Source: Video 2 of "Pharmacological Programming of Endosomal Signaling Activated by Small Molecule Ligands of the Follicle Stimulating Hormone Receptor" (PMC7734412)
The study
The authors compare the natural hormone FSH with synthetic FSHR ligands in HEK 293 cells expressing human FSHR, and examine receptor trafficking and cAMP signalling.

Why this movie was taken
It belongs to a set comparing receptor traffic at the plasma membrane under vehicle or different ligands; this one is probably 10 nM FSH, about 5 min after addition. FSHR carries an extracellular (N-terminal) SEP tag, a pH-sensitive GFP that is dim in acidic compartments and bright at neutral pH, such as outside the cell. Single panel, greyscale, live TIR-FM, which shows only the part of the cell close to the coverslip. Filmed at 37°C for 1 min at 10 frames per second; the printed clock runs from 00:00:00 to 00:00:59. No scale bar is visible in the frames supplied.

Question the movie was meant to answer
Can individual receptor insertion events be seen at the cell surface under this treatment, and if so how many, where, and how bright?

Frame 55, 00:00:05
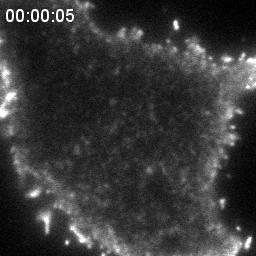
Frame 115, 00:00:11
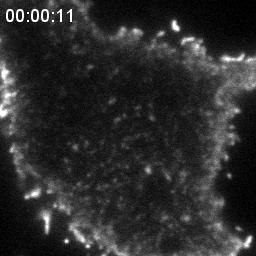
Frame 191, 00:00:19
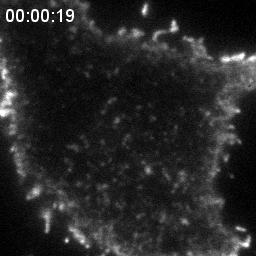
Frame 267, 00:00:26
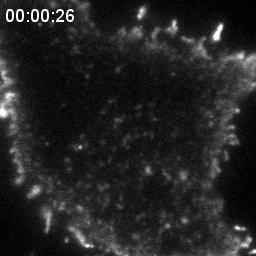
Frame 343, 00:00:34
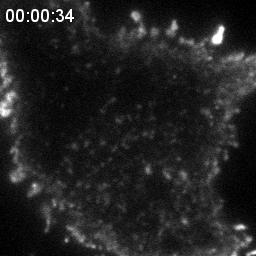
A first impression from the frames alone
Insertions pause as a lit point before releasing receptor, and summed signal then rises. Seen: the compact phase varies from about 0.1 to 1.5 s in one cell, and summed signal commonly rises about twofold as the spot widens. Known: SEP brightens when an acidic lumen meets neutral medium, so full neutralisation followed by diffusion should not raise the total. Inferred: a narrow pore may only partly neutralise the lumen or hold back receptor, and widening then completes both steps. A vesicle flattening into the brighter part of the evanescent field could give the same rise. The wide range of pauses suggests regulated pore widening, which could affect how quickly recycled FSHR reaches hormone.

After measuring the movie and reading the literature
Receptor vesicles glow briefly before spreading at surface
In one cell, 8 of 12 hand-picked receptor insertions that first glowed as a fixed point for 0.3 to 1.4 seconds became clearly brighter in total as they spread, a change that microscope optics could produce and that does not by itself show a regulated pore.

Nothing in these movies tests the cause: there is no pH-insensitive tag, acid pulse or polarised light. What can be tested is whether the staging is real.

Receptors tagged outside with a pH-sensitive green protein light up when their vesicle meets neutral medium, then should spread in the surface membrane. The first reader saw insertions wait as a lit point and brighten in total as they spread. In the FSH cell, difference montages show fixed points that last 2 to 14 frames before a patch expands. Of 12 hand-picked bursts with at least 3 compact frames, 8 reliably rose (more than 1.3-fold, z above 3); over all 16 picked bursts the median rise was 1.92 and 11 passed. Three did not rise and two were marginal. With a smaller aperture the median falls to 1.42. Over all machine-found pauses only 16 of 35 rose above 1.3, median 1.22, in a list that includes drifting spots. So the staging is real for clear bursts, but how common it is, and the figure of twofold, are not established. Four spots that did not spread gave a median 0.86, although one still brightening reached 1.78. Jumps, repeats and saturation do not explain the long plateaus.

Among five other movies it is clear in one: video4, 7 of 8 picked bursts, 3 of 4 with pauses of at least 3 frames. Video3 is weak (3 of 13 by machine).

The mechanism is open. The reader proposed a narrow pore that half-neutralises the lumen. The steep onset and lack of drift allow a pore, but protons should cross one in far less than a second (inference). A simpler cause of the rise is optical: label moving from a round vesicle into flat membrane comes nearer the glass. Reconstituted fusion gives this trace with no pH change (PMC8631473). The pause may be an open but narrow pore or a docked vesicle with a mildly acidic lumen; compact spots that move or vanish without spreading keep the second alive.

The source paper counts events and reports brightness at burst; Figure 3 and Supplementary Figures 1-4 do not report a waiting stage. Figure 6 was known only from its legend. Variable retention of tagged receptors is known in neurons (PMC4217495), and variable release rates for TfR and Langerin (PMC5525284). What remains new is this profile for FSHR carriers, in one cell with one clear repeat. Longer pauses with FSH are only a lead.

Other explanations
1. Narrow pore with partial neutralisation, then widening completes both (first reader). For: step onset, stationary plateau, centre brightening. Against (inference): protons should equilibrate through a nanometre pore in far less than 1 s, so a steady half-neutral lumen would need flicker or strong pumping. Receptor hold-back by a narrow pore stays possible but does not raise the sum alone. Pore-limited pH as main cause of the rise: 0.15.
2. Docked, unfused vesicle with a lumen near pH 7, visible before the pore opens; fusion then neutralises and flattens it. For: compact spots that move or vanish without spreading exist (video3 frame 226; 24 of 77 in the main movie). With SEP pKa near 7.1 (established), a lumen near pH 7 would give a twofold rise. Against: onset within 1-2 frames with no approach seen. Neutralisation at fusion as main cause of the rise: 0.25.
3. Measurement artefact: noise selection, aperture, partial first exposure. For: twofold shrinks to 1.42 in the 5-pixel aperture, which light may leave; the all-candidate median is 1.22; short pauses cannot be separated from partial exposure; one control spot reached 1.78. Against: 7-14 frame plateaus with rise z up to 25 and control median 0.86. About 0.05 for the longest pauses, higher for pauses of 1-2 frames.
4. Two successive fusions at one site: not excluded for single events.

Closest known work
Nearest: PMC8631473 (opened), reconstituted fusion in TIRF. Same: step, delay, then rise of total intensity as label enters flat membrane; flickering pores can slow release. Differs: artificial vesicles, lipid dye, no receptor or pH sensor.
PMC4217495 (opened): SEP receptors in neurons, transient and persistent insertions, pore closing and reopening. Same: tagged receptor held at its insertion point for a variable time. Differs: over 4 s, decay after the peak, no later rise in the passages read. Jullié 2014, which it cites for pore closure (PMC6705249), could not be opened.
PMC5525284 (opened): TfR-pHluorin and Langerin, variable release rates modelled per event. Differs: no two-step rise in the passages read.
PMC5732320 (opened): same group, SEP-LHR puffs averaging 1.46 s; no staged profile in the passages read.
PMC10400899 (opened): review of decay modes.
PMC8083903 (abstract opening only): insulin granules, ring and dot fusion; a lead only.
Left as new: the staged profile for FSHR carriers in HEK 293 cells, in one cell plus one clear repeat.

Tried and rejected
A low-threshold difference detector returned 8435 hits, mostly noise and edge motion. Two automated compact-to-spread classifiers disagree (16 of 19 against 16 of 35 above 1.3): the first favours spreading events and fires early on bright spots, the second admits drifting spots; both are reported but not relied on for frequency. Detections clustered at frames 68-76 were checked for a global brightness jump; none found. A plateau-slope test and the video6 montage stopped with a script error; no result is claimed. My first draft said bursts without a rise open within a frame; this is withdrawn, because 411 had 3 compact frames and 378 and 500 had 2. It also counted video3 as a clear repeat; that is narrowed to weak.

